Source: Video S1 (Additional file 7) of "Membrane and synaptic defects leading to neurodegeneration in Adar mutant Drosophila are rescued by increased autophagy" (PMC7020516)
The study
Adar edits hundreds of transcripts in the fly brain, many encoding ion channels and synaptic proteins. The authors use flies carrying Adar5G1, a null allele that deletes the entire Adar transcribed region, and look for other genes whose dosage modifies the mutant's phenotypes, including viability, open field locomotion, lifespan and brain histology.

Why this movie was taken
It shows the behaviour of the Adar5G1 null mutant alone, without any second mutation, to go with line-crossing counts made in a gridded Petri dish. A companion movie shows Adar5G1 flies that also carry one mutant copy of Tor. This is a single greyscale view of an adult fly at 320 by 240 pixels, with no fluorescent marker, labels, clock or scale bar. There are 150 frames, about 145 of them distinct. Frame interval, magnification, and the sex and age of the fly are not stated, nor is whether the fly was stimulated before filming.

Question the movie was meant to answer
How does an adult fly without Adar hold itself, use its legs and move about on an open surface?

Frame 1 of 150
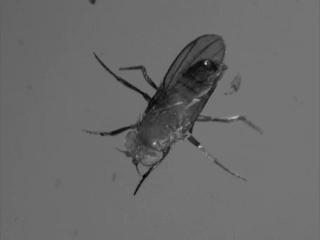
The subject is an adult fly whose neurons lack Adar, standing upright with its wings folded over the abdomen. All six legs are spread wide around the body: one foreleg reaches ahead past the head, the other out to the side, and the middle and hind legs extend well out from the trunk.

In a normal fly, motor circuits in the thoracic ganglia drive the legs, typically as alternating tripods during fast walking. Joint and load sensors in the legs adjust each step, while descending neurons from the brain start, stop and steer walking. Adar normally converts selected adenosines to inosine in neuronal transcripts, recoding ion channels and synaptic proteins that set firing and transmitter release. The null allele removes this editing everywhere, so the movie tests whether the circuits can still produce posture, coordinated stepping and travel.

The splayed stance suggests that the legs still support the body, and nothing indicates paralysis or collapse, but one frame cannot separate a held pose from a paused step or weak postural control. The pale eyes probably reflect a white-mutant background, and the dark abdominal tip hints at a male; neither is confirmed. Whether the fly walks, grooms or stalls must come from the later frames.

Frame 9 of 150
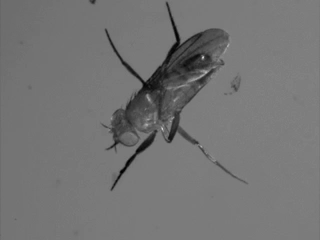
The fly drives its legs actively but gets almost no travel from them, and its trunk tips sideways. One of the two rear legs on its left flank repeatedly folds against the thorax and reaches forward, while the neighbouring leg stays outstretched. The right hind leg unfolds backward and then holds. This uneven activity does not look like alternating tripods; misplaced steps, righting or attempted grooming remain possible.

By frame 9 the right foreleg has disappeared beneath the head or body, and the trunk has rolled toward that side, exposing the left eye and flank. Losing support at the right front probably helped tip it. The head shifts by less than a quarter of a body length, while the abdominal tip barely moves.

Motor neurons and muscles therefore still work; the likelier weakness is coordination or postural feedback, perhaps from unedited channels and synaptic proteins. The first frame's wide stance was a moment within movement, since one leg tip was already blurred.

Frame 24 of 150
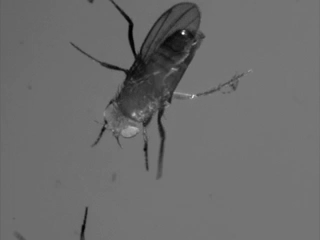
The fly regains support at its right front and now pivots in place instead of walking. The right foreleg reappears ahead of the head by frame 11, and by frame 14 all six legs are spread and the head is more level, which supports the idea that losing that prop helped tip it. The trunk swings to the fly's right, swings back by frame 17, then turns left by frame 24, while the head ends almost where it began.

Between frames 17 and 21 the trunk is nearly still while the left hind leg sweeps back beside the abdomen and then comes down against the left middle leg. Leg-rubbing grooming is possible, as is a failed step. Either way, one limb can act while the others hold, so this is not paralysis; stepping probably remains poorly converted into forward thrust.

What look like another fly's leg tips have appeared ahead, without contact, so a social stimulus could affect later behaviour.

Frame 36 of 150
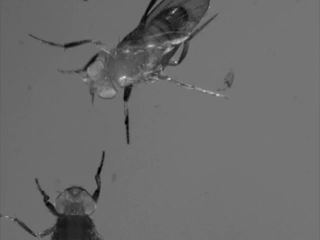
The mutant now moves its whole body: it backs up, then turns to its right, away from a second fly ahead. The leg tips seen earlier did belong to that fly, whose head and thorax have come into view. The mutant's trunk stays nearly in place until frame 32, then retreats by roughly a seventh of a body length by frame 34 and has swung right by frame 36.

The middle legs briefly move in opposition: the left reaches forward as the right sweeps back, then they reverse. This suggests that some left-right coupling in the thoracic ganglia survives without Adar, tempering my earlier emphasis on poor coordination, though a full tripod is not established.

The other fly truly walks in: its head appears at frame 25 and, after a pause, advances by about a fifth of a body length between frames 30 and 33, the left foreleg swinging first and the right after it. That right foreleg reaches forward at frame 33, one frame before the main retreat, and stops about a tenth of a body length from the mutant's left foreleg. Visual avoidance is plausible; in other work, descending "moonwalker" neurons, which receive touch and looming signals, drive backward walking (PMC7710706). A chance postural adjustment could look similar.

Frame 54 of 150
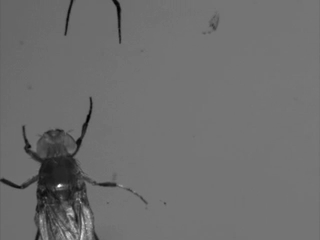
The mutant turns about 60° further to its right, away from the other fly, as its head sweeps through a wide arc while its wing tips stay almost in place. The turn comes in bouts: a rapid swing by frame 39, a stall with slight reversal by frame 42, then another swing by frame 48. The left legs reposition during the turn and one swings again by frame 51, so stepping can reorient the body, but this is mostly pivoting rather than travel. Descending steering commands probably still reach the thoracic leg circuits; the stop-start output could reflect unstable activity without editing, or an ordinary pause.

The second fly barely moves its trunk through frame 51, holding its forelegs spread ahead. Its apparent advance at frame 54 is a shift of view, since surface debris moves with it. Continued approach therefore cannot explain this turn, although its mere presence might. Its genotype is unstated but probably also Adar-null, making its stillness relevant too.

The same shift carries the first fly's trunk out of sight by frame 54, leaving only two of its left legs in view. The second fly is now the animal whose body can be followed.

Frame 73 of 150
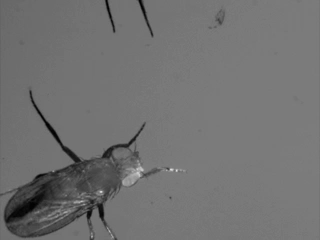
The second fly, now the one whose body is in view, breaks a steady standing pause with a right turn, swinging about 60° within six frames. Until frame 63 its legs hold a wide stance, so tonic motor output is maintained without the trunk sagging. Its right foreleg, on the inside of the turn, starts to bend at frame 64 and is folded beside the head by frame 67. The body then lurches ahead and to its right by about a quarter of its length by frame 70 as the left legs reposition. By frame 73 the forward part is lost, so the net result is rotation with a sideways shift.

This fly is probably also Adar-null. If so, its turn, about twice as fast as the first fly's last one, argues against uniformly slow leg output; starting or sustaining forward walking may be harder. Pivoting alone is not abnormal: in other work, walking flies pivot mainly by shortening inner-leg strides (PMC12778575).

Of the first fly, only left leg tips show. One, probably the hind leg, drifts from about frame 57 and swings out by frame 65. Vision or substrate vibration from it could have triggered this turn, but a spontaneous bout remains possible.

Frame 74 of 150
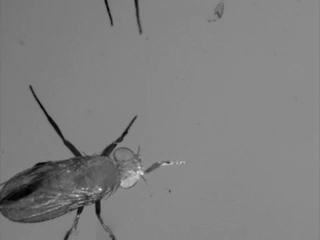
The second fly continues its right turn, rotating about 10° more between these two frames, so the bout recorded in the last note had not ended. After correction for a small shift of view, its head moves to its right and its abdomen to its left around the rear of the thorax, which makes almost no headway.

The left foreleg, on the outside of the turn, straightens from its bend across the head, while its tip shifts only slightly. The left middle and right foreleg tips stay nearly planted, and the right hind leg sweeps backward. Extensor muscles in the outer foreleg are probably pushing the front sideways while the planted legs bear load, though passive straightening as the trunk rotates could look similar. Different legs therefore still take different roles in this fly, probably also Adar-null, even though the result is rotation rather than travel.

The first fly, mostly out of view, also moves one left leg, but the second fly was already turning, so this movement cannot have started the bout.

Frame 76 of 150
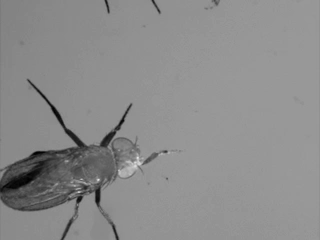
The second fly has almost stopped turning, so this bout ends abruptly in a braced stance. After correction for a shift of view, its trunk rotates only a degree or two to the right over these two frames, compared with about 10° in the single step before. The foreleg ahead of its head and the leg angled out beside its left eye keep their tips nearly planted. The rearmost visible left leg draws its tip slightly inward, mostly by frame 75, then holds.

Leg muscles probably switch from pushing the body round to bearing load, helped by joint and load feedback. That the trunk neither overshoots nor sags suggests that some stopping and postural control survives in this probably Adar-null fly, though planted legs and friction could brake it passively.

The first fly repositions one leg by frame 75, yet the second fly shows no clear response within one frame. That weakens the idea that every such movement triggers a turn.

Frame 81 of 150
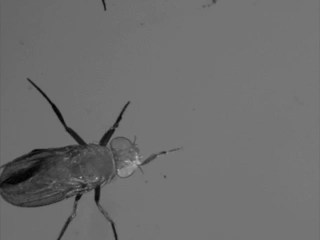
The second fly holds the braced stance reached at the end of its turn, so the interval is a pause with no stepping. Once a small shift of view is allowed for, its trunk turns by no more than about a degree, and the visible legs keep their spread. Only the far end of the foreleg ahead of its head seems to change, its tarsus lying straighter by frame 79, which may be a small adjustment of grip or load.

Sustained motor neuron output, with joint and load feedback, probably keeps the legs propping the body, although cuticle stiffness and foot adhesion also help. The lack of trunk sway or tremor suggests that quiet standing is better preserved than forward walking in this probably Adar-null fly, but a pause alone is not abnormal.

The first fly draws one leg back out of view between frames 78 and 80, and the second fly has not responded by frame 81. This further weakens the idea that a neighbour's leg movements reliably trigger turns.

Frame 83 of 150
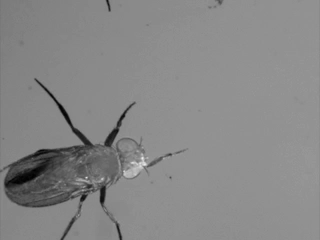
The second fly continues its pause, with no step or turn. Its head, thorax and leg tips all move together with the surface debris, so the apparent forward slip is a shift of view, and the joint angles of the visible legs stay essentially unchanged. That shift also exposes more of a leg trailing beside the wing tips, probably the left hind leg. This suggests that all six legs are spread, giving the trunk a broad base of support rather than leaving it propped on the front legs alone.

The stillness fits continued tonic drive to the leg muscles, aided by passive stiffness and foot adhesion, but cannot separate a normal pause from difficulty starting to walk without Adar, and this fly's genotype is itself an inference.

A second leg tip of the first fly enters view at frame 82 and is gone by frame 83, while its other visible leg holds. The second fly shows no immediate response, although a delayed one remains possible.

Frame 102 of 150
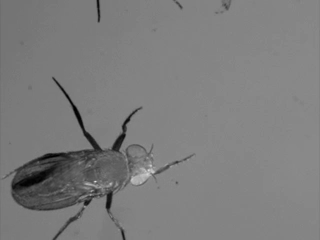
The second fly is still paused, but it now makes small postural adjustments instead of holding completely still. Relative to the surface debris, the tip of its long left leg, probably the middle one, creeps forward by just under a tenth of a body length, mostly by frame 93 and again by frame 102. The foreleg ahead of its head and the leg beside its left eye keep their tips planted, while the latter bends more at its outer joints. The trunk edges forward and turns right by only about two degrees. Load and joint feedback may be retuning muscle drive to redistribute weight; a foot slipping under load, or a weak step command that never recruits the other legs, could look similar.

The first fly is the more active. From frame 91 one of its left legs, probably the hind one, swings back and forth every few frames, by up to about a fifth of a body length, while the leg beside it holds. Leg tremor is reported in Adar mutants (PMC3902911), so misfiring leg circuits are possible, although grooming or searching could look similar with the trunk out of view. The second fly neither turns nor retreats, so leg movement at this distance does not reliably evoke avoidance.

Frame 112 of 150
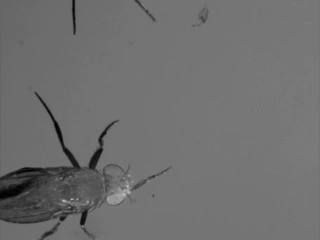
The second fly is beginning to swing its front end slowly to the right without lifting a foot, after holding nearly still until about frame 107. Its apparent backward slide is only a shift of view. Relative to nearby debris, its head moves right by about a twentieth of a body length, mostly after frame 107 and fastest at the end, while the trunk turns about four degrees.

Both forefeet stay planted, so their joints must flex or extend beneath the moving body. The tip of the left middle leg creeps slightly forward with the trunk, perhaps sliding or lightly loaded. Thoracic circuits are probably shifting weight toward the right legs. This could precede a turn, but uncorrected postural drift would look similar.

The first fly keeps waving one leg, reversing every few frames, while another of its feet stays planted. That repetition on a fixed base looks more like one leg oscillating than like walking. The lean begins during it, so delayed avoidance is possible, but the second fly ignored earlier leg movements.

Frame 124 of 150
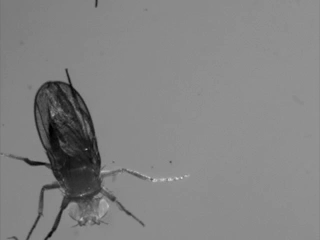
The second fly ends its pause with another fast right turn, about 80° within eight frames. Its lean nearly stalls until frame 117, so it did not drift steadily into the turn. By frame 118 its right foreleg has left its planted position and folded beside the head, while the body surges ahead and to the right by roughly a sixth of its length. The forward part is lost by frame 120, and afterwards the head swings right as the abdomen swings left.

On the outer side, the middle leg swings forward by frame 118 while the foreleg stays planted, and the foreleg follows by frame 119. They trade places again later: the foreleg swings, blurred, at frames 122-123 while the middle foot holds, then the middle leg swings by frame 124 while the foreleg holds. This exchange of swing and support suggests that coordination between neighbouring legs survives in this probably Adar-null fly.

This fly's earlier fast turn also began with right foreleg folding and a brief lurch, so this looks like a repeatable motor sequence whose forward drive is not sustained. The repeated rightward direction could reflect avoidance or a turning bias; the first fly extends a leg by frame 116, just before this turn.

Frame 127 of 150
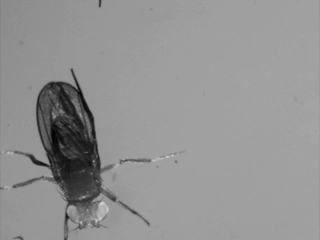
The second fly ends its fast turn and resets its legs rather than walking on. By frame 125 its trunk has shifted about a twentieth of a body length to its right, with slight headway and little further rotation, then almost stops. Both middle legs nevertheless keep sweeping backward through frame 126, the right one much farther, while the right foreleg draws in beside the head. The left fore and hind feet stay planted, probably bracing the body.

A loaded backward sweep should push the body ahead, so the middle feet are probably slipping or lifted, with the legs returning to a wide sideways stance. A failed propulsive stroke could look similar. Normal walking usually alternates the two middle legs; here they move together. The first fly's middle legs moved in opposition around frame 36, but that was another animal backing up, so the contrast may reflect the task as much as faulty coupling. Muscles still deliver quick strokes and an abrupt stop, but this activity again yields little travel. By frame 127 the legs hold still.

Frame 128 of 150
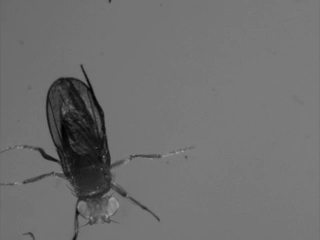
The second fly holds the stance it reached at the end of its turn. Its head, thorax, wing tips and visible leg tips all shift together with the surface debris, so the apparent slide is only a shift of view, and no leg steps or changes its joint angles. Neither middle leg continues its backward sweep, which supports the earlier reading that the legs had come to rest by frame 127.

The legs keep an uneven but broad base of support: the left hind leg trails beside the wings, while the two rear right legs spread sideways. Tonic motor drive, passive joint stiffness and foot adhesion probably share the job of holding it. One frame interval is too short to tell a normal pause from trouble starting to walk without Adar.

Only the tip of one foot of the first fly is still in view, so that fly has not walked off during the second fly's turn. The view also darkens, but its brightness has stepped up and down many times since about frame 74, so this is weak evidence about startle.

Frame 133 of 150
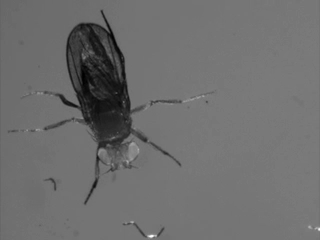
The second fly extends its pause: it takes no step and makes no turn. Relative to the surface debris, its eyes, thorax, wing tips and leg tips hold their positions, and the joint angles stay essentially unchanged. The view shifts by almost half a body length, but the fly itself makes no headway. The shift also reveals the right foreleg reaching out ahead and the two rear right legs spread sideways, confirming that all six legs form a wide base of support.

Sustained motor drive probably combines with joint stiffness and foot adhesion to keep this stance steady, so quiet posture again looks better preserved than sustained walking in this probably Adar-null fly. If the dish rather than the camera was moved, the fly was carried and jolted without visibly reacting. That could reflect normal freezing, weak mechanosensory responsiveness or too mild a stimulus.

The shift takes the first fly wholly out of view. A bent, leg-like piece comes into view near the right forefoot and, from frame 131, a larger pair of bent, leg-like shapes farther ahead, perhaps a third fly or detached parts. None of them moves on its own, and none evokes a turn.

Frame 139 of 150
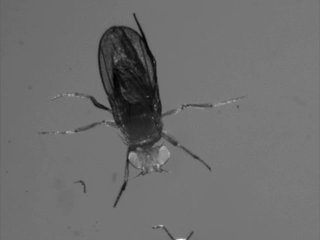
The second fly prolongs its pause, with no step or turn in any of these frames. Its head, thorax, wing tips and all six legs travel with nearby surface debris, and the joint angles stay essentially unchanged. Fly and debris even rotate together by about a degree while some faint specks stay fixed in the view, so the dish was probably moved under the optics, although camera movement is not excluded.

If so, the fly is being carried in small, uneven steps yet neither braces visibly, walks nor startles. Holding this wide stance probably needs little beyond tonic drive to the leg muscles, joint stiffness and foot adhesion. The lack of response could mean too gentle a stimulus, normal freezing, or weak conversion of vibration and visual motion into a walking command without Adar; an unedited-brain defect cannot be singled out here.

The leg-like piece near the right forefoot keeps its shape and moves with the debris, making a detached fragment more plausible than an active neighbour. The larger bent shapes farther ahead are equally still.

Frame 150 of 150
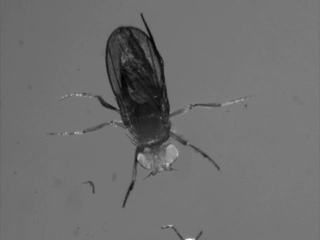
The second fly stays paused but turns its head about four degrees to its left while the trunk and feet hold still. The movement builds between about frames 142 and 147 and lasts to the end: the left eye moves back toward the thorax and the antennae swing left, while the wings, thorax and all six leg tips keep station with the surface debris.

Neck motor neurons have probably driven a small gaze shift, so at least some head control works while walking stays off. The view itself rotates by less than a degree in the same direction, so this does not look like compensation for being turned; passive neck movement is less likely but not excluded. The bent, leg-like shapes farther ahead stay motionless.

Overall, two flies stand, pivot and stop, one backs up, and the other takes a short forward walk early on, but neither sustains forward walking in view. If both are Adar-null, that fits a problem starting or maintaining locomotion more than paralysis, though attributing it to missing editing needs control flies.

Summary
Brain commands start, stop and steer walking; thoracic circuits turn them into leg movements, refined by joint and load feedback. Adar normally recodes channel and synaptic transcripts in these neurons. The movie follows two flies, probably both Adar-null. The first fills frames 1–51: its legs move unevenly, its trunk tips toward the right front near frame 9, recovers and pivots by frame 24. The second walks in ahead of it by frame 33. The first backs up by about a seventh of a body length and turns right in bouts at frames 32–48; the view then leaves its trunk, with only left legs showing until about frame 128. One of these swings back and forth from about frame 91 beside a planted foot. The second fly stands until frame 63, makes a fast right turn at about frames 64–76, then pauses with small adjustments and a lean. It turns right again by about 80° at frames 117–125, surging ahead by a sixth of its length before losing the advance. Its legs settle by frame 127, and it stands to frame 150 while its head alone turns left by about 4° at frames 142–147.

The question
The movie answers partly. Both flies usually stand upright on a wide base without collapse, although the first rolls near frame 9 and its trailing leg oscillates. Their legs can brace, reposition and make quick strokes, but mostly pivot the body; the only forward walk is the second fly's short advance at frames 23–33. This fits difficulty starting or maintaining walking better than paralysis, and agrees with the low line-crossing counts and leg tremors reported for Adar mutants (PMC7101428, PMC3902911). In the companion movie, the fly with one mutant Tor copy walks from wall to wall of its dish. Unstated genotypes, an unknown frame interval, a shifting view, mutual stimulation and the lack of a wild-type fly limit the conclusion; one animal per condition cannot establish the effect of Tor dosage.

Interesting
1. The second fly's two fast turns both go right and begin with right foreleg folding and a brief lurch; with the lean between them they take it from facing the first fly to facing away. This could be a repeatable turning program, an individual bias or avoidance. The resemblance is fairly clear; the cause is uncertain. Track many isolated and paired mutants and controls, scoring turn direction and leg order.

2. One left leg of the first fly moves repeatedly beside a planted neighbour, early (frames 1–12) and again from about frame 91. Hyperexcitable leg circuits could cause it: Adar-null larval motor neurons fire faster than normal (PMC3902911). Grooming, searching or failed steps are alternatives. Confidence is low to moderate. High-speed filming from below, plus neuronal Adar rescue or enhanced GABA signalling, would separate these.

3. The second fly's head turns while its trunk and feet stay still (frames 142–147), and the first fly's leg movements often evoke no turn. Gaze control may survive while sensory drive to walking is weak. The head turn is fairly secure, the interpretation speculative. Deliver calibrated visual and vibration stimuli to mutants and controls, measuring head and leg responses separately.

